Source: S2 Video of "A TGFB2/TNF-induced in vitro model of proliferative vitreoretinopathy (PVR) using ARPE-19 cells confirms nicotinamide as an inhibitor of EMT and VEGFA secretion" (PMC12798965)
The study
The authors treat confluent cultures of ARPE-19, a human retinal pigment epithelium cell line, with the cytokines TGFB2 and TNF, alone or together ("TNT"), as a dish model of proliferative vitreoretinopathy, a scarring disease of the retina. They use live imaging and other assays to study the cells' response.

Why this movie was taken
It is part of the live-imaging description of the TNT treatment. Left panel: control medium. Right panel: TNT (standard dose 10 ng/mL TGFB2 plus 5 ng/mL TNF). Blue is Hoechst, a DNA dye that marks nuclei; cell bodies and borders are not shown. Widefield fluorescence, 4x objective, one image every 20 min for 72 h. The caption says imaging followed three days of pretreatment. No clock is visible in the first and last frames. The caption gives a scale bar of 1000 µm, but none is visible in those frames.

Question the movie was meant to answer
How do the positions and arrangement of the nuclei change over time, if at all, in each condition, and do the two conditions differ?

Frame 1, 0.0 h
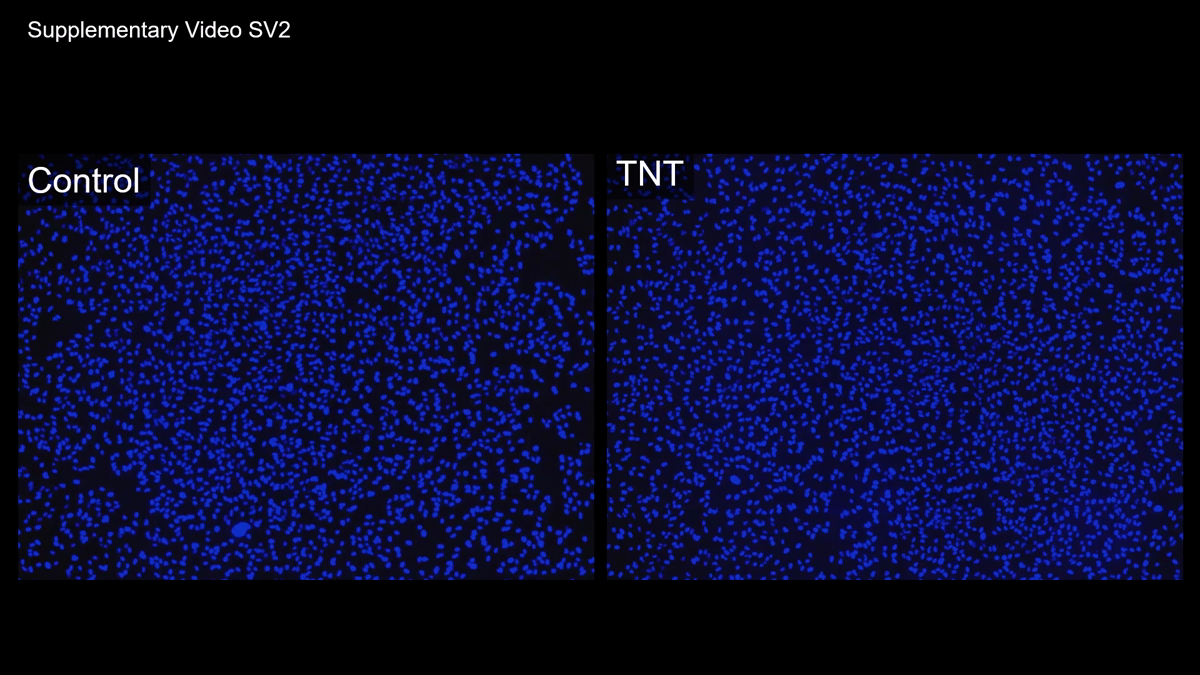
Retinal pigment epithelium normally forms a single, largely non-dividing sheet beneath the photoreceptors, its cells held together by junctions and anchored to Bruch's membrane. ARPE-19 cells model this sheet only loosely. In proliferative vitreoretinopathy, displaced RPE cells lose epithelial character, migrate and build contractile membranes that pull on the retina. The two cytokines are known to push that way: TGFB2 signals through SMAD2/3 toward matrix production and actomyosin contractility, while TNF activates NF-κB and can reinforce loss of junctions. With only Hoechst-marked nuclei visible, the movie tests whether cells stay put, wander singly, align or gather collectively; it cannot show junctions, shape or matrix directly.

At the start, each culture has roughly 2,000 separate, mostly oval nuclei in view. Despite the three days of pretreatment given in the caption, TNT cells remain spread across the field, with only mild local crowding and no dense aggregates, and neighbouring nuclei share almost no common direction. Control cells are actually less evenly distributed, crowded centrally with nucleus-poor patches near the edges; whether those are bare or covered by spread cells is unknown. The cytokines have therefore not yet visibly rearranged these nuclei. That does not mean the cells are unchanged: in the companion phase-contrast movie, another TNT culture given the same pretreatment starts out spindle-shaped and locally aligned.

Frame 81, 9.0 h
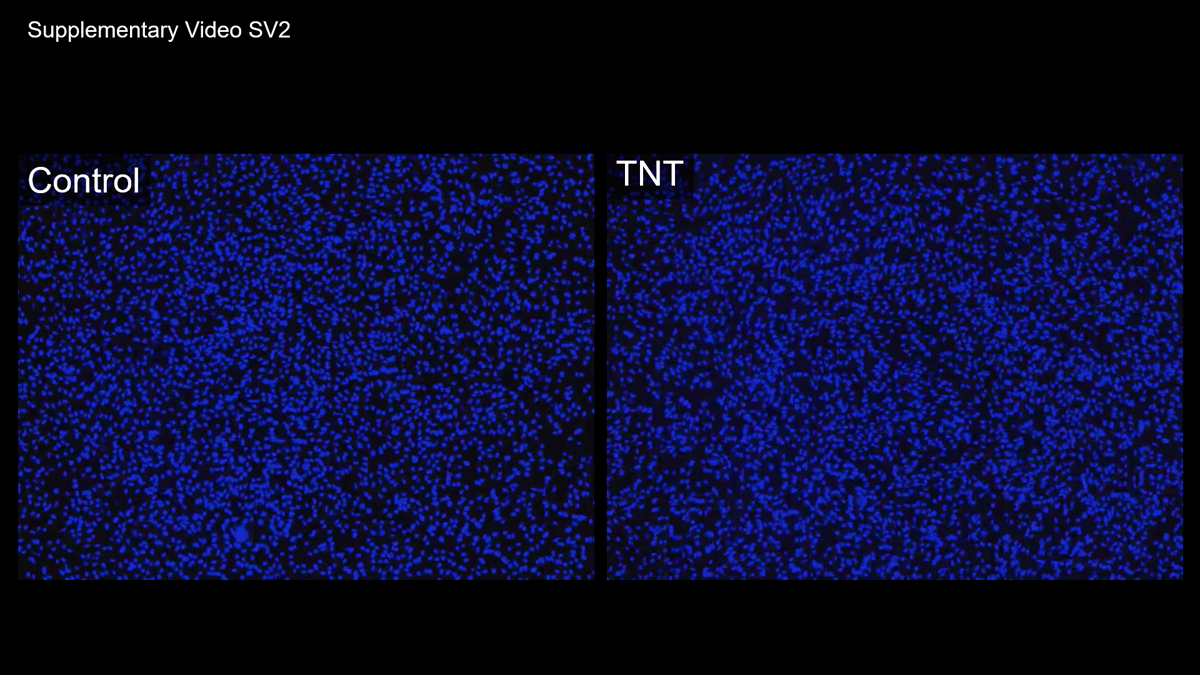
Cells in both cultures are motile, at about the same speed to begin with, near 0.16-0.17 µm/min. By 9 h the TNT cells have risen to about 0.22 µm/min while control cells stay near 0.15, so the cytokines are making cells more mobile before they make any lasting cluster.

Control nuclei progressively enter the nucleus-poor patches near the field edges, which shrink over the first six hours and are mostly filled by 9 h. This resembles a sheet evening out its density as cells spread or migrate into available space. TNT cells keep a fairly even density across the field, but their local texture grows slightly patchier as control texture smooths. One loose crowd appears by about 3-4.5 h and disperses again by 9 h, so it is a passing encounter rather than an aggregate. Cytokine-boosted actomyosin tension or faster random migration could each make such short-lived crowds.

Nuclei also become smaller and more numerous in both conditions, by about a fifth in control and a tenth in TNT, so this is not TNT-specific. Control nuclei show no net movement into the field, which makes influx an unlikely source; division, or dim nuclei becoming detectable, could account for it, and individual mitoses cannot be resolved here.

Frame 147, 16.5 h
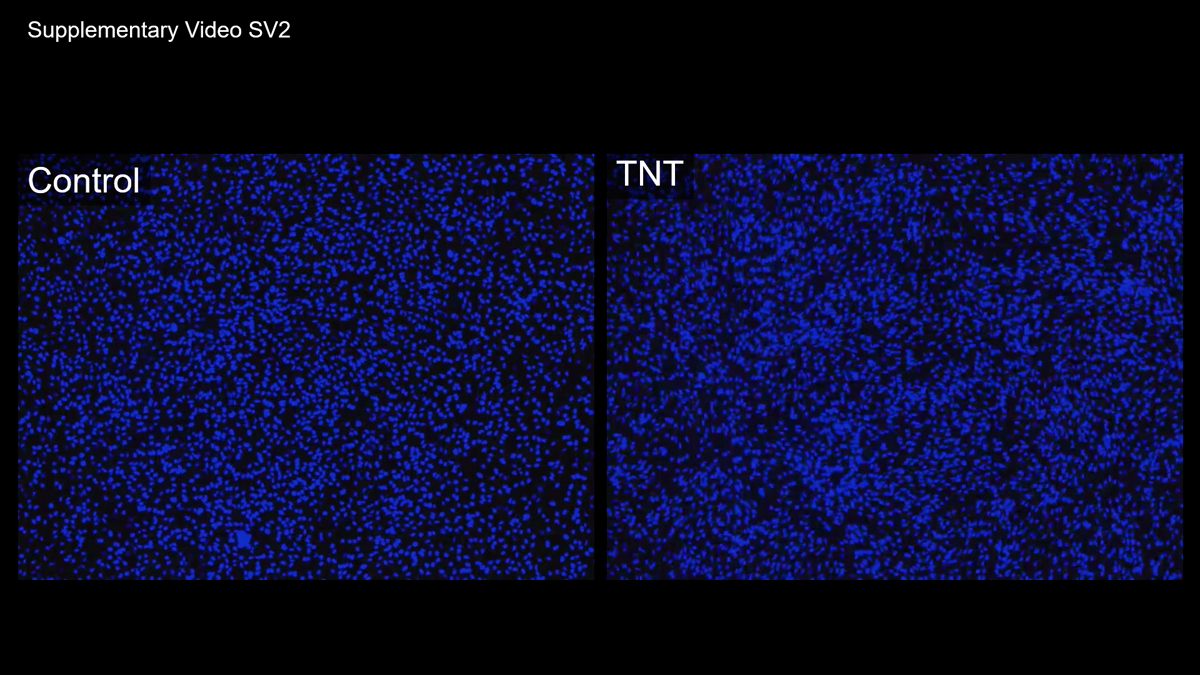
TNT cells are speeding up while control cells settle. By 16.5 h TNT nuclei move at about 0.25 µm/min, whereas control nuclei have slowed to about 0.1. Control cells have filled their sparse patches and become denser, so they may be slowing as a crowded epithelial sheet does when it jams; TNT cells at similar density do not, as expected if the cytokines loosen or override that restraint.

TNT cells are also beginning to organize into local streams. From about 11.5 h more of their nuclei look slender, and by 16.5 h neighbours weakly share a direction that differs from one neighbourhood to the next. Nuclei often follow the long axis of the cell, so this suggests spindle-shaped, mesenchymal-like cells packing side by side, as confluent fibroblasts do. Cytokine-driven stress fibres and aligned matrix probably contribute, though neither is visible.

Crowding deepens gradually: by 16.5 h diffuse dense zones lie just below the middle of the field and near one field edge, separated by nucleus-poor lanes. Nuclei blur together in the densest zones, consistent with overlap, but no compact aggregate has formed.

Control cells keep rounder, separate nuclei and a more even spacing, and their one small bright clump does not visibly recruit neighbours. Because they are also slowing, they do not show what untreated but equally motile cells would do.

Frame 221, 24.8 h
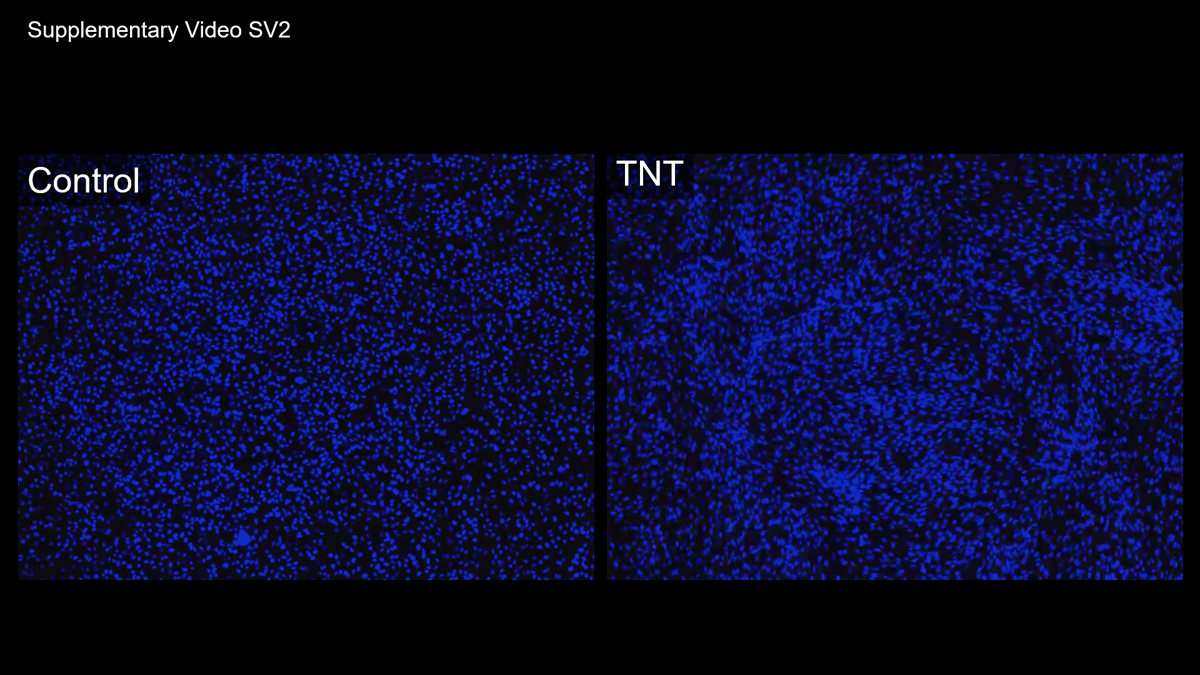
TNT cells are joining their local streams into longer bands, and are now at their fastest, about 0.27 µm/min at 20-24 h. Within a stream neighbours travel both ways along the shared axis more than they travel together, as spindle-shaped cells sliding past one another would.

The crowd near the field edge persists throughout: it tightens by about 20.7 h, then draws out by 23.5-24.8 h into an oblique band with many slender nuclei lying along it. A second, differently oriented band sharpens nearby as the ground between them loses nuclei. Another crowd, just below the middle of the field, thickens over the same hours and holds its place. On the opposite side from the edge crowd a long stream is forming, and from about 20 h nuclei in it drift toward a common point from both directions, at roughly 7 µm/h net. Clearing therefore goes with cells moving along bands into crowds.

Elongated cells that align with their neighbours and migrate along shared matrix could build such bands, and contractile tension along them would reinforce the order. The edge crowd's loosening into a band shows that gathering is still reversible.

Control cells have slowed below 0.1 µm/min and remain evenly spread, without comparable streams, and their single clump still does not grow.

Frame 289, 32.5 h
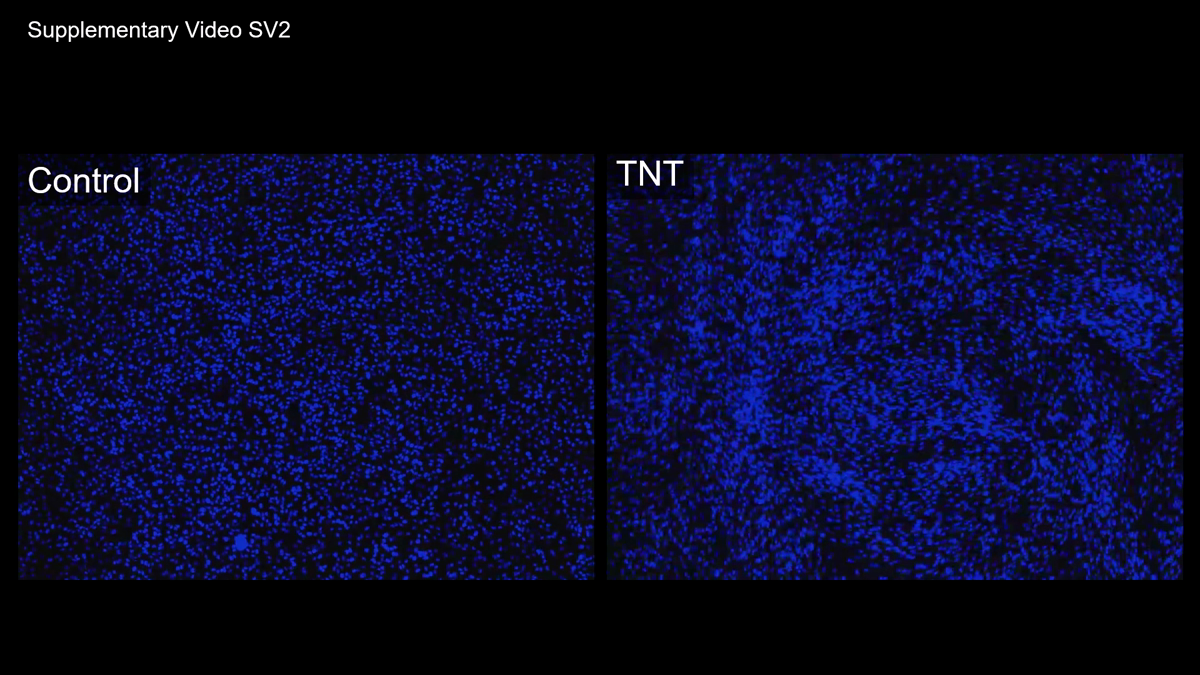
TNT cells are now separating into distinct, differently aligned domains and streaming into a new crowd. In the long stream, nuclei flow in from above at about 10 µm/h net and from below more slowly, and by 32.5 h their meeting point is the densest spot in the field. Migration toward it or tension drawing the stream inward would look alike.

In the middle of the field, a domain of roughly parallel nuclei splits from the band below it: small gaps at about 27.4 h join into a clear nucleus-poor lane by 31.3-32.5 h. Its far end becomes crowded and faces a crossing stream running nearly at right angles, with another sparse zone between them. The edge crowd regathers while keeping its oblique band, so cells are exchanging between looser and denser states rather than collapsing steadily.

Cells pulling along their shared axis, gripping aligned neighbours more strongly than crossing ones, could open such seams; migration along each domain could do the same. The boundaries are mostly depleted along their length, while the crowds sit at ends and meeting points. Whether the lanes are bare or bridged by stretched cell bodies cannot be seen.

Control nuclei now barely move, at about 0.06 µm/min or less, against about 0.25 in TNT. They stay evenly dispersed and their clump remains isolated, so the domain pattern is still confined to TNT.

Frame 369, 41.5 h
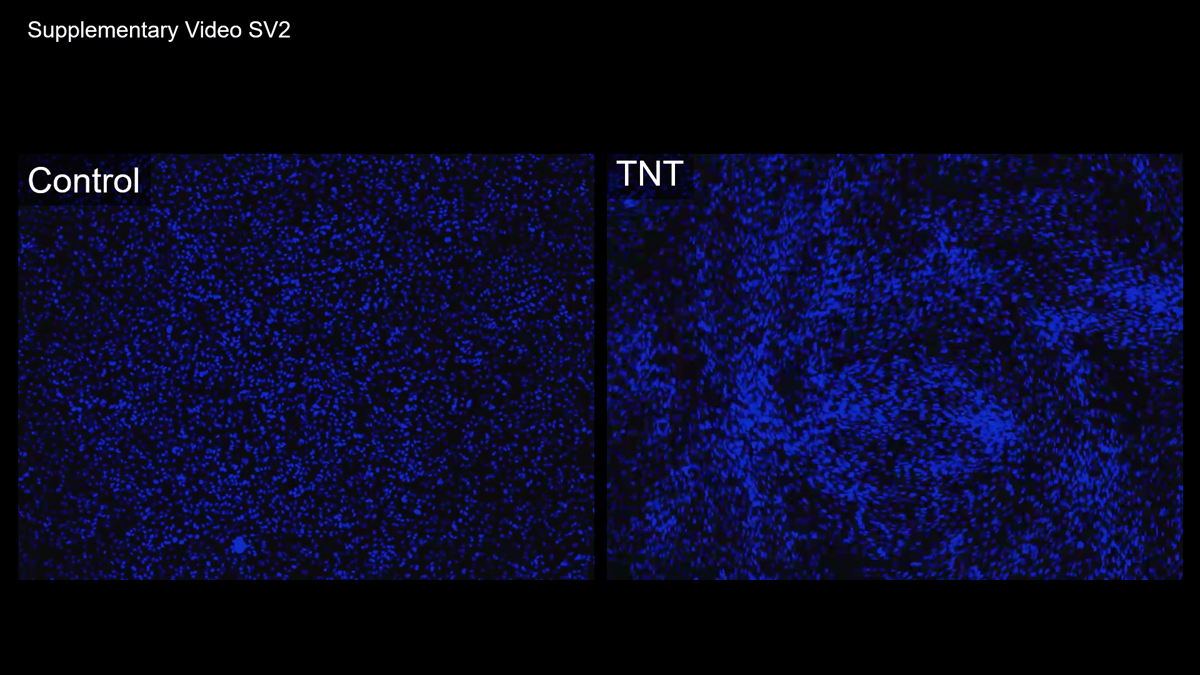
TNT cells are condensing at particular points in their aligned pattern. The long-stream crowd is the densest at 37-39 h, still fed from both directions along the stream, but that inflow fades by about 41 h and its density levels off. Meanwhile the crowded far end of the central domain, diffuse at 32.5 h, tightens from about 35-37 h and by 41.5 h is the densest focus, its nuclei overlapping, in nearly the same place. The lower band now curves toward it, partly closing the lane between them, so two arms of aligned cells converge there, beside the crossing stream. The domain's opposite end is also crowding.

Boundaries may thus empty along their length while cells gather where streams converge. In myoblast sheets, cells pile up at the heads of stationary, comet-shaped orientation defects and then stack in crossed layers, and a retinal pigment epithelial line stacks at such defects too (PMC10019763). This could be similar, with contractility or cell-made matrix helping to hold the sites.

The edge crowd swings from oblique to nearly parallel with the central domain, losing its lower arm as the adjoining gap widens. A smaller crowd forms where the crossing stream meets it. Cells are gathering at several sites, not one centre.

Control cells remain dispersed and nearly stationary, and their clump is unchanged.

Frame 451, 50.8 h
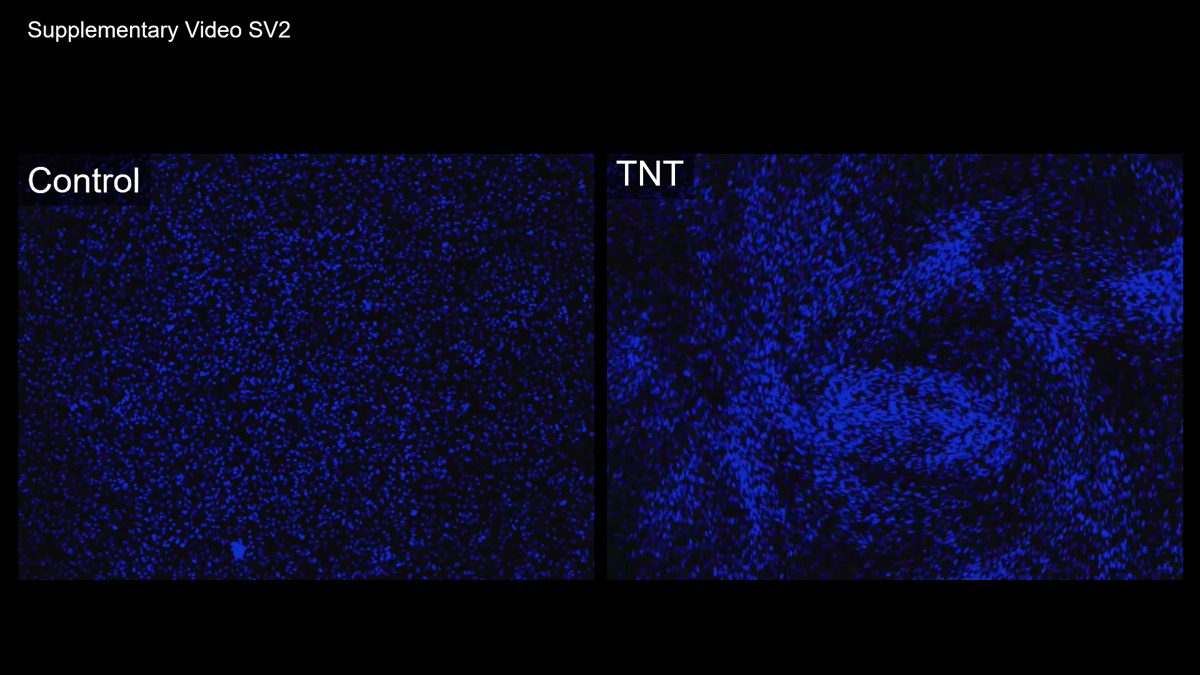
TNT cells are consolidating the central domain into one dense, lens-shaped island. Its two arms close over the nucleus-poor space between them, largely filling it by 47.7-50.8 h. The end facing the long stream, already crowded at 41.5 h, catches up with the other by about 45-47 h, then both crowded ends blend into a more evenly packed band of parallel nuclei. Nuclei around both ends drift inward at about 4-6 µm/h net, and those above and below at about 2-3 µm/h, so the island is fed from all sides but fastest along its length. The focus described at 41.5 h was therefore not a fixed gathering point.

This net inflow directly supports redistribution as the source of the added nuclei, although local division may add some. Tension and adhesion between side-by-side cells probably help draw the arms together; cells crawling over one another could do the same.

Above the clearing over the island, a loose cluster grows into a compact oblique streak. The edge crowd tightens while its bridge to the crossing stream thins. The long-stream crowd no longer draws nuclei in and begins to thin, spreading along its stream, so cells are condensing in some places while dispersing in others.

Control cells remain dispersed, and their clump still does not grow.

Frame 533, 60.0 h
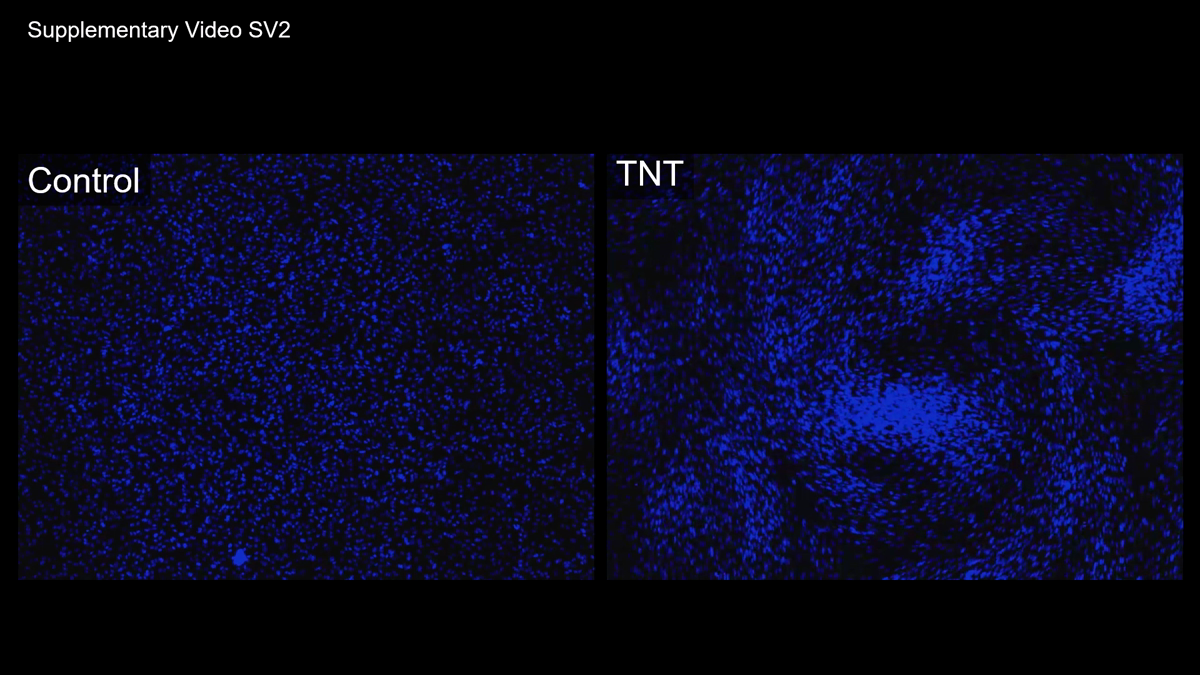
TNT cells are now drawing the central island inward into a single compact focus. At 50.8 h it was a long band of distinguishable parallel nuclei. Its ends then thin as its middle fills steadily through the interval, and by 58.5-60 h the core is so packed that many nuclei merge, suggesting that cells are stacking in more than one layer. In other ARPE-19 cultures, TNF and TGFB2 together likewise make spindle-shaped cells gather into piled-up aggregates (PMC5515442). The even packing at 50.8 h was therefore a transitional state.

The dense part of the island shortens by about a third while its width hardly changes, so it draws in along the axis its nuclei had shared, as expected if aligned actomyosin bundles and matrix pull lengthwise. Nuclei at both ends move inward at about 4-5 µm/h net, which active crawling could also produce. The tips and the ground just beneath empty as nuclei there move into the core, again favouring redistribution over division alone.

Not every crowd condenses: the once-densest crowd, in the long stream, disperses as nuclei drift away from it both ways along the stream. The oblique streak persists without comparable tightening, the crossing-stream crowd loosens, and the edge crowd stretches along the field border.

Control cells stay dispersed and almost motionless around their unchanged clump.

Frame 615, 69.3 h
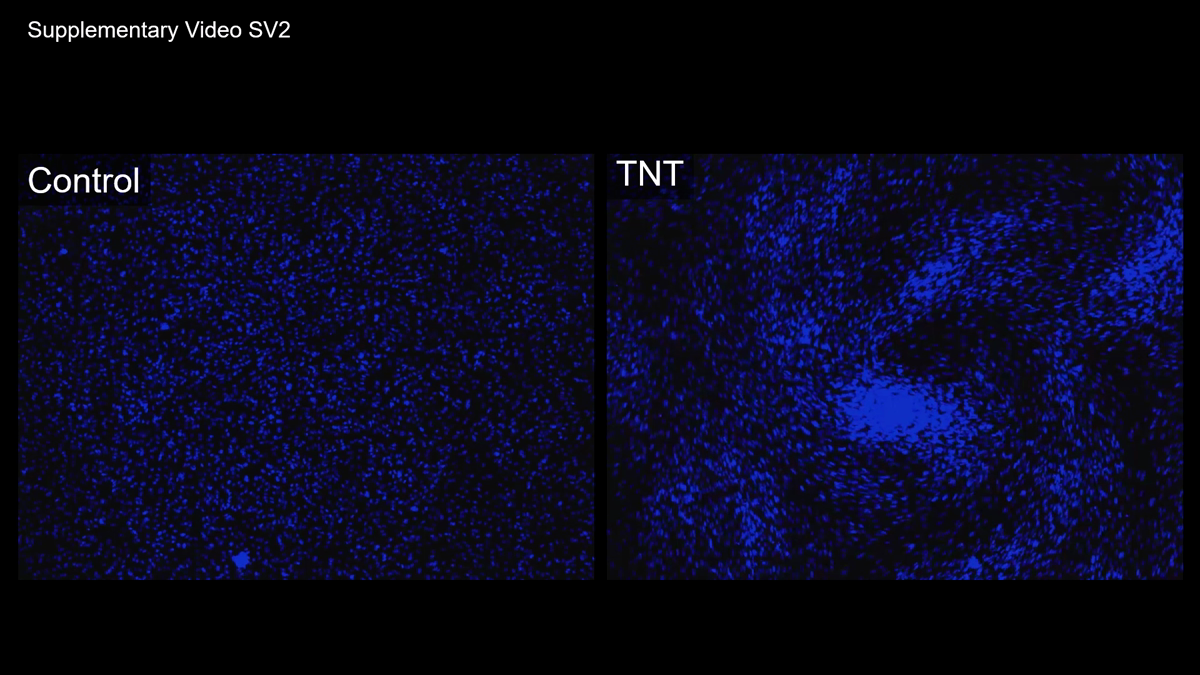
TNT cells are compacting the central island into a shorter, blunter mound. Nuclei merge across most of the core by about 64.7-66.2 h while the tips continue to thin, mainly at the end facing the long stream; after that the outline changes little, although nuclei at both ends still creep inward at about 3 µm/h net. Contraction may be meeting resistance from crowded nuclei, adhesions or matrix. TNT cells as a whole have also slowed to about 0.11 µm/min, less than half their peak, so fading motility could stall compaction as well. Stacking remains the likeliest reading, although Hoechst blur in widefield exaggerates how solid the core looks.

The oblique streak narrows and lengthens, and from about 66.2 h slender nuclei extend from its lower end toward the island, lining the curved edge of the clearing. Cells under tension often align along such an edge, and this arc may link the two crowds mechanically; guided migration could also build it. Nuclei around the arc show no net movement down into the island, so it does not look like a feeding route.

The edge crowd keeps its density as an oblique band along the field border. A small knot tightens in the long stream near the end of the arc, and another appears near the lower border, so condensation remains local. Control cells stay dispersed, and their clump still does not grow.

